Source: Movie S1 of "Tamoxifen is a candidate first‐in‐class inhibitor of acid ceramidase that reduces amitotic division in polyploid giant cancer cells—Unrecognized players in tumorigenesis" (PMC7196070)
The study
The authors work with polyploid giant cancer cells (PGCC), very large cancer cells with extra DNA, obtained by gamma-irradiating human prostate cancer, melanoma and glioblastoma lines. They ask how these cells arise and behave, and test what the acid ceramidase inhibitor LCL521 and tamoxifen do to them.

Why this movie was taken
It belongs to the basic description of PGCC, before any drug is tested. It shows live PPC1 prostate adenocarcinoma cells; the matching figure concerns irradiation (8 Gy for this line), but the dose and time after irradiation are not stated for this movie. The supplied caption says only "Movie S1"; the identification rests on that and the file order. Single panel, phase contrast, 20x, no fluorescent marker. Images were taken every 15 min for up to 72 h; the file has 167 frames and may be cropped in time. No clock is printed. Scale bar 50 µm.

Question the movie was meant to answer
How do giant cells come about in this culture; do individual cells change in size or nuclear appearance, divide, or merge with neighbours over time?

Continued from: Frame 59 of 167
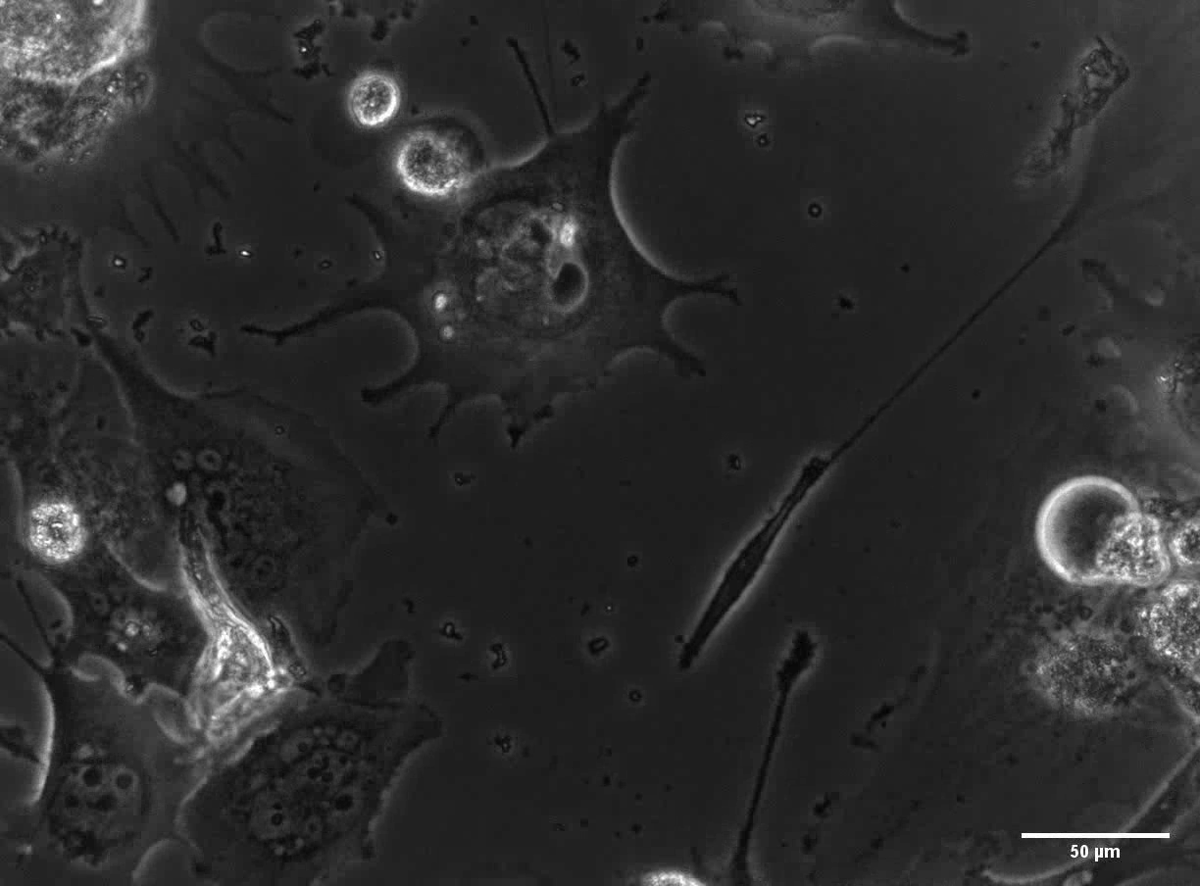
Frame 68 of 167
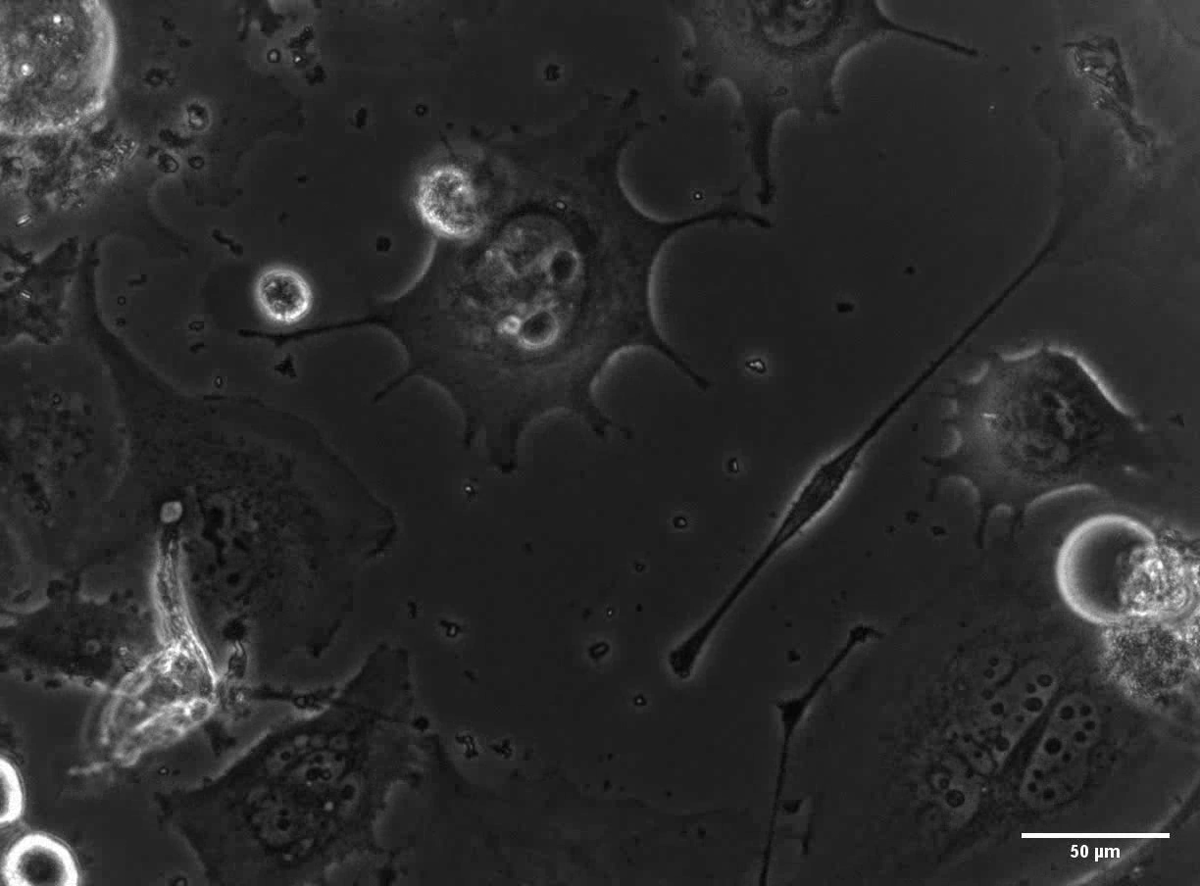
A second cell probably goes through mitosis, again smaller than the largest giants. The lower-left cell with dark nucleoli in one nucleus about 32 µm across draws in toward the corner. A smooth sphere about 33 µm across then appears there and, in the last 15 min, gives way to two rounded bodies of about 25 µm. The sizes match the earlier division, but the cell is cut off by the field edge, so its identity and completed cytokinesis are inferred; its neighbour with many ringed bodies stays flat.

The first division's broader daughter loses its last ring-like bodies, about 6 h after cleavage, leaving dark, lobed nucleolar material in one nuclear region. That weakens the idea of lasting separate small nuclei; merging nuclear fragments or cleared vacuoles would both fit.

At the lower right, a very flat giant shows two large, closely apposed nuclear regions packed with nucleoli. One binucleate or deeply lobed giant, or two abutting cells, could explain this; no fusion is seen.

The irregular giant withdraws its arms, then re-extends them without dividing. The strand's swelling shifts toward its thread, which thickens while the opposite foot holds, suggesting cytoplasm flowing through a living process rather than a passive tether.

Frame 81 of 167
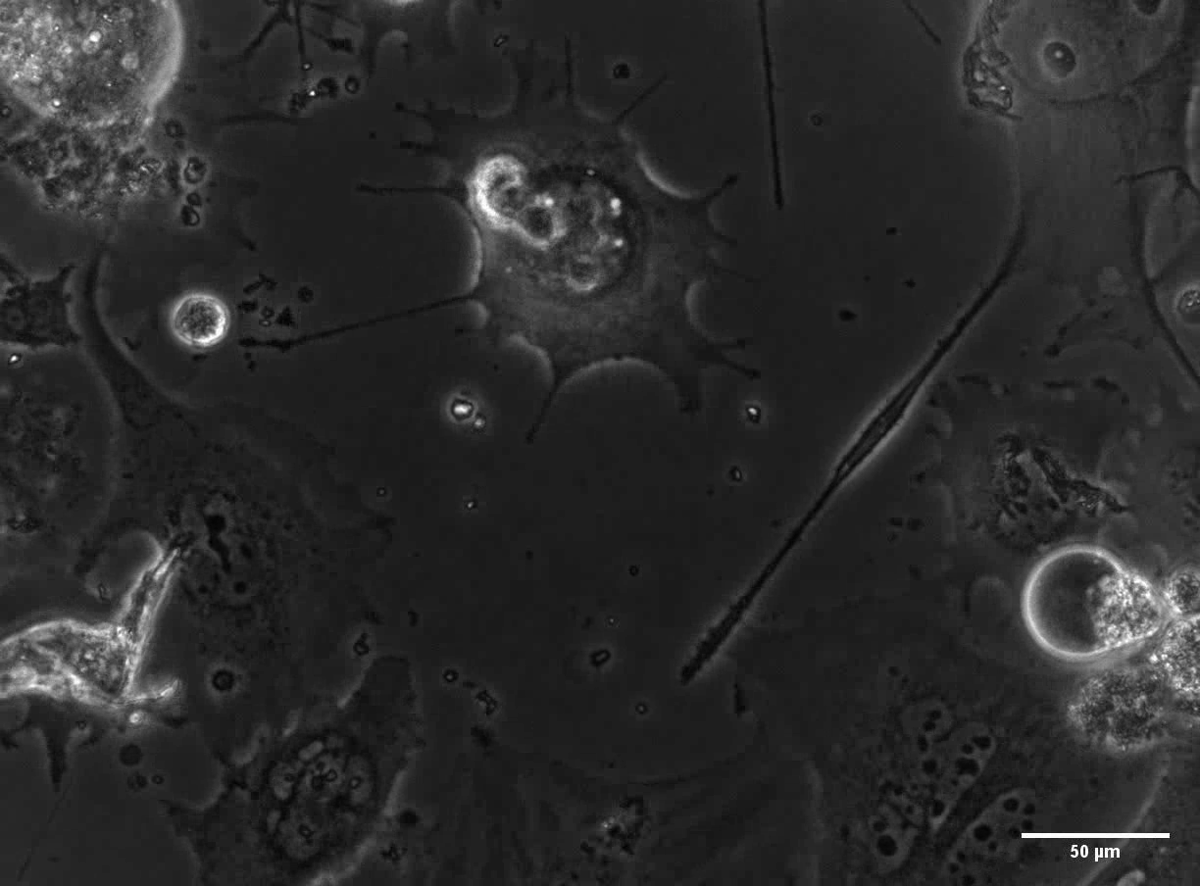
A third cell probably divides, and again it rounds to about 33 µm, smaller than the giants. The flat cell above the blebbed cell of the right-hand cluster crawls to the field edge and at about 1½ h becomes a smooth sphere there. It stays round for about 30 min; by 2¼ h there are two elongated, ruffled bodies. Another 30 min on, the inner one has flattened beneath a patch of dark, irregular material, and flat cytoplasm persists beyond it, consistent with a second daughter. The edge hides part of this, so complete cytokinesis is inferred. The lower-left pair flattens within 30 min, favouring division over death.

The giants do not divide. The lower-right giant's two nuclear regions shift together, favouring one binucleate or lobed cell. The round cell on the irregular giant becomes a crescent beside its nucleus: engulfment is possible, but so is deformation on top.

A giant with dense nucleolus-like spheres enters at the upper right, its cytoplasm continuous with the strand. Its two spheres sit about as far apart as the departed giant's did, so it is probably the two-sphere giant returning, still trailing its tail.

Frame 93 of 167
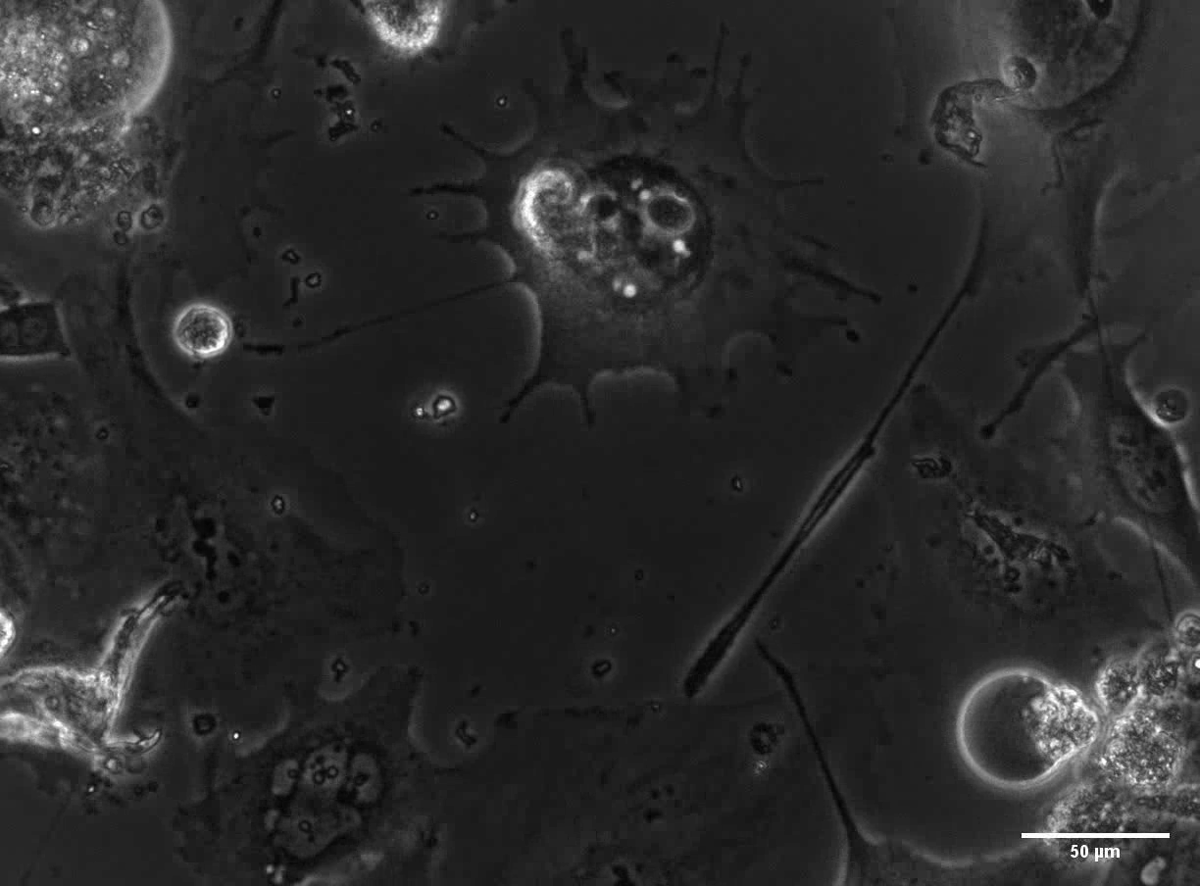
Over these 3 h the giants keep their bulky nuclei and move, without visibly dividing or fusing. The lower-right binucleate or lobed giant crawls out of the field, its two nuclear regions travelling together until they leave. In the last hour its rear draws into a concave arc and a long retraction tail, as expected when actomyosin pulls against a lagging adhesion. The blebbed cluster drifts about 45 µm the same way and may be dragged along.

The irregular giant's nuclear region moves about 30 µm with the crescent-shaped cell still pressed against it, so the two are held together; engulfment remains possible. A large ringed body there could be a vacuole or a nuclear lobe.

The third division's inner daughter stays spread and crawls about 25 µm, supporting division over death. An oval, nucleolus-bearing nucleus shows beneath its dark material, part of which separates, so that material is probably surface debris.

The strand's swelling slides back toward its anchored foot, suggesting cytoplasm can shift both ways.

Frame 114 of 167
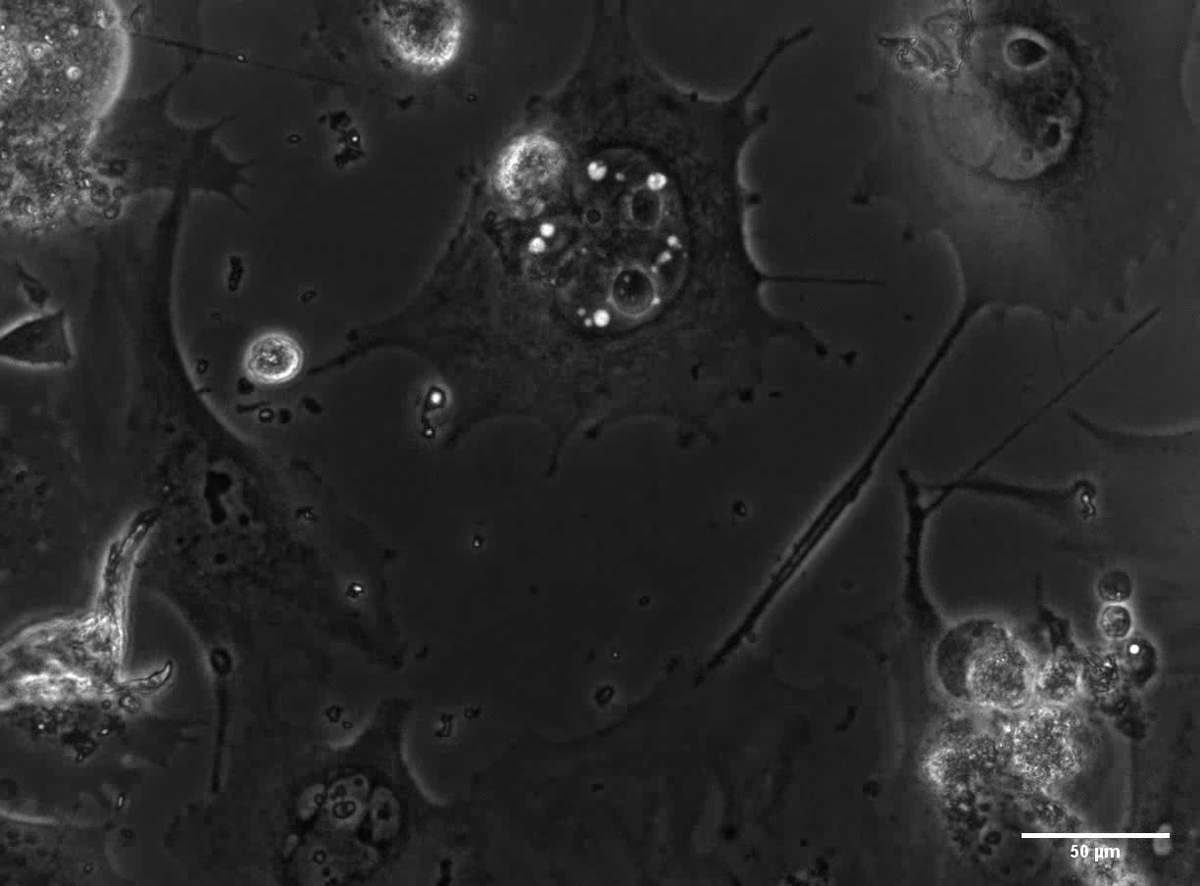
The clearest new candidate for fusion is beside the dying cluster, though overlap could explain it. Within 2½ h, a spindle-shaped cell at the field edge spreads, touches the third division's inner daughter and crawls against or onto it, and their boundary is lost. For about the next hour two nuclei lie side by side in what looks like one flat sheet, pressed together and moving toward the cluster as a pair. Then the mass slides under the cluster and hides them. The newcomer's thin tail and the daughter's upper corner end on one forked stalk. Thin sheets stacked without merging could look the same, and no membrane marker separates these readings. The daughter's dark material shifts off its nucleus, so it is probably surface debris.

The blebbed cell probably loses membrane integrity: at about 2¼ h its clear dome loses its bright rim and turns granular, then shrinks.

The irregular giant does not divide; refractile droplets multiply around its ringed bodies, perhaps lipid or lysosomal stores. Its attached cell rounds up again from a crescent, making complete engulfment less likely. The upper-right giant now shows dense bodies within one large nuclear outline, and the strand joins its edge, strengthening its identification as the returning two-sphere giant.

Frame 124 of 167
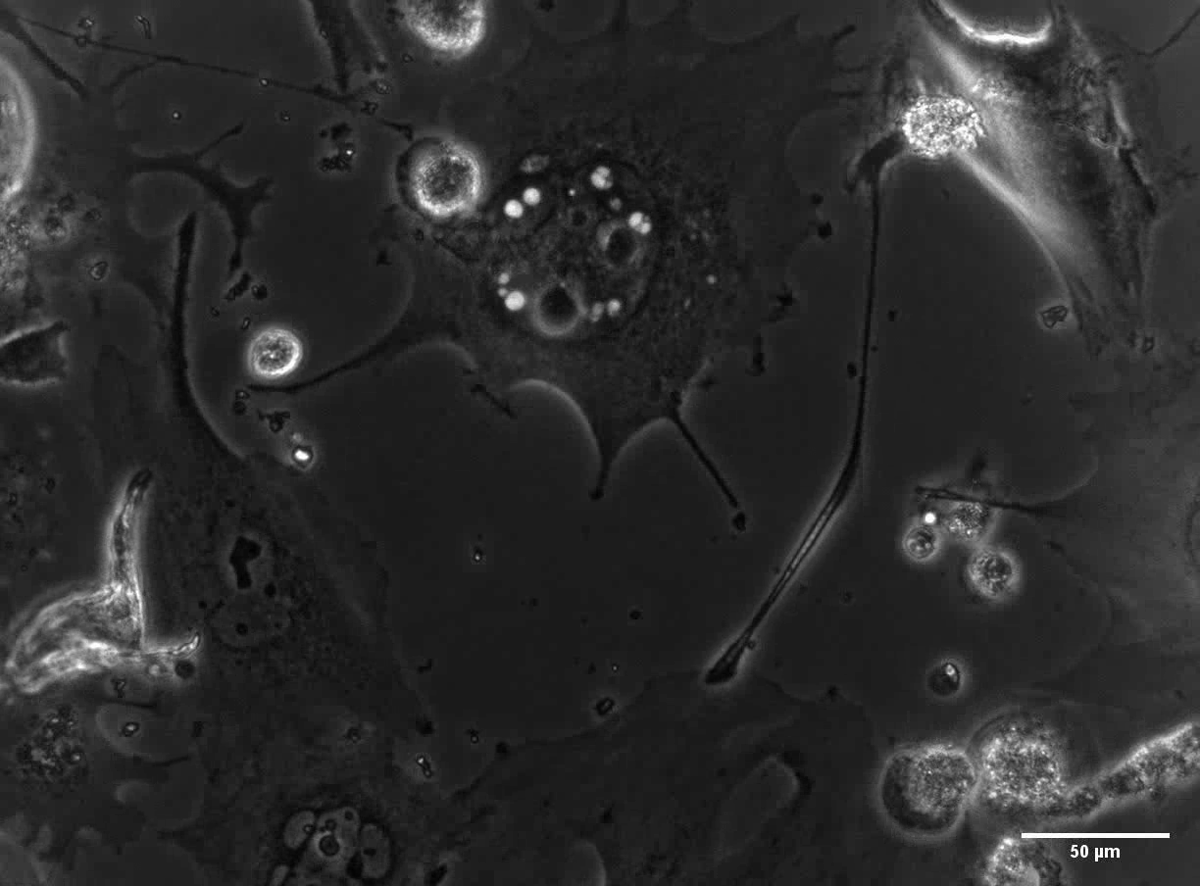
The upper-right giant contracts sharply in the last 30 min: its flat sheet withdraws, its body thickens into refractile ridges and its nucleus is obscured. Actomyosin probably drives this; retraction before migration, early rounding or detachment are all possible, and nothing yet shows mitosis. The strand responds mechanically, its upper end dragged up and inward while its foot holds, so it straightens and thins. That strongly supports its being the giant's own tail. A granular round cell that settles beside the giant an hour before the end lands on its sheet and then shifts roughly 60 µm with the retreat, so it is probably attached.

The irregular giant neither divides nor fuses. Its companion cell moves away from the nucleus and ends as a distinct sphere at the giant's margin, further weakening complete engulfment.

The forked stalk comes apart within 15 min. Its horizontal arm proves continuous with a separate flat cell entering from the right, so that arm says nothing about fusion. The daughter's stalk and the newcomer's thin tail let go in the same 15 min, as they would if both now belonged to one cell, although one release could have triggered the other. Small granular spheres from the dying cluster end up against the arm, probably carried passively.

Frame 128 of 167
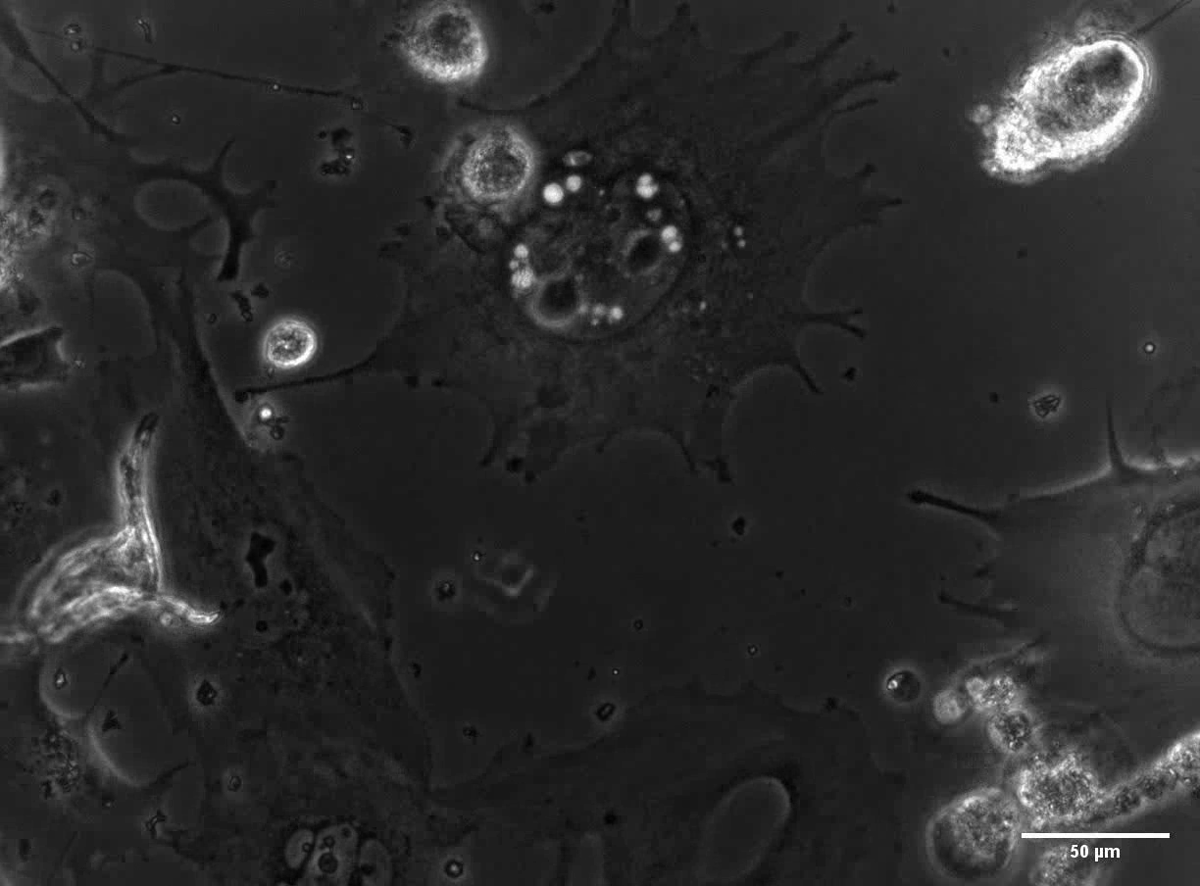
The returning two-sphere giant becomes the first giant here to give up its spread shape and round up, making it a candidate for attempted mitosis, though detachment or death would look similar. Within 15–30 min the tail's foot lets go and the tail is drawn in, as expected of a tense process still joined to the cell. Its remaining lower feet release in the last 15 min, leaving a refractile oval roughly 50 µm long, with the granular body still attached as a cap. The smaller dividing cells became smooth spheres within about 15–30 min; this slower, uneven collapse is less typical of mitosis. Division into lobes, respreading or disintegration will decide.

The irregular giant withdraws its lower arms and spreads toward the vacated ground, without dividing. Its companion moves back over it, its boundary intact.

The flat cell with the horizontal arm crawls in from the right and proves to be another giant, with a nuclear region about 50 µm across.

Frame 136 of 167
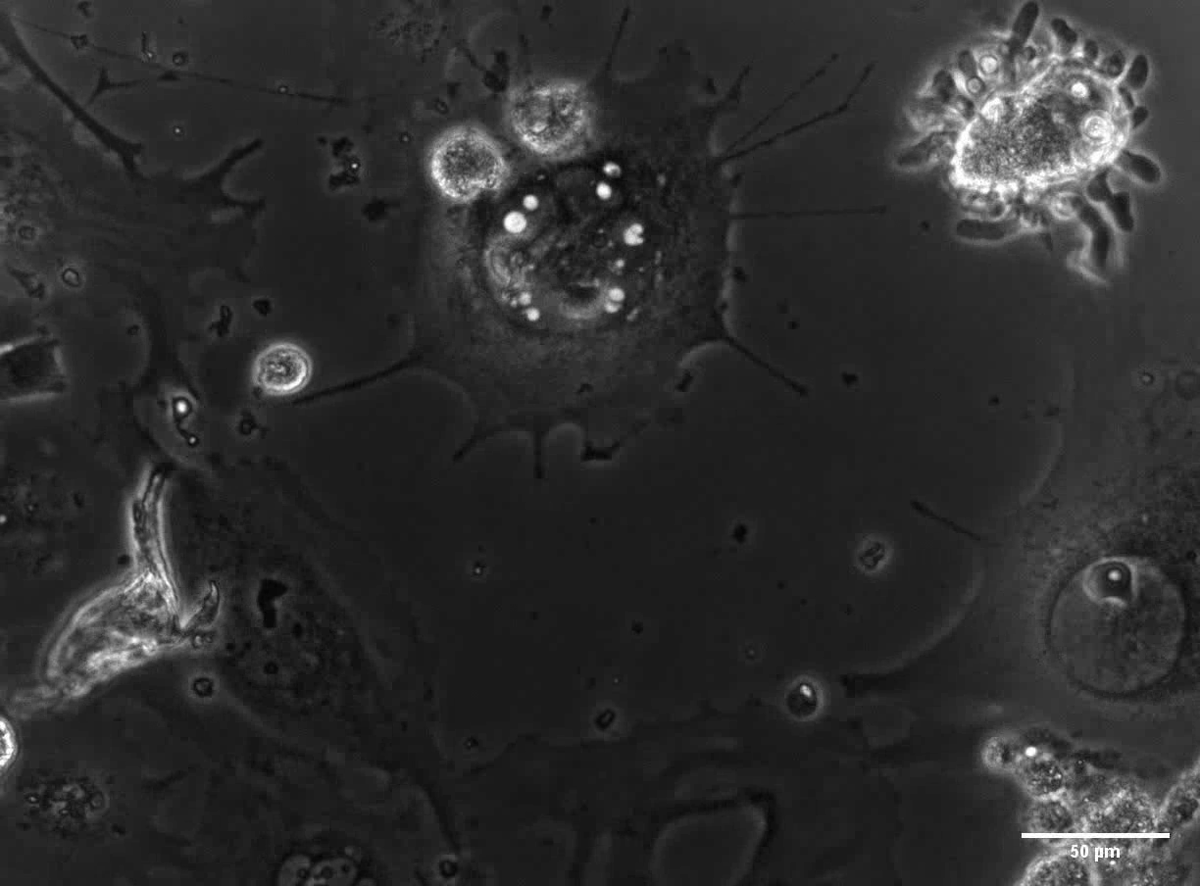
The two-sphere giant is probably dying rather than dividing. Over the first 45 min its surface roughens with blebs, by 1 h phase-dense fingers project all around it, and by 2 h the longest reaches roughly 30 µm. It neither cleaves into lobes nor respreads. Actomyosin squeezing cytoplasm through a weakened cortex could drive this, as in late apoptosis; death after failed mitosis is possible, but no chromosomes are visible. The core stays refractile, so gross lysis is not evident.

The irregular giant pulls its right margin in by about 50 µm during the second hour, leaving thin retraction fibres, while its droplet-ringed nuclear region barely moves. Its companion touches another round cell, and both remain separate spheres.

The right-hand giant replaces its arm with a broad lamella spreading toward the dying giant. A ringed body with a dense core, about 15 µm across, appears over its nucleus, perhaps a vacuole with engulfed material or something lying on top. No giant divides or fuses.

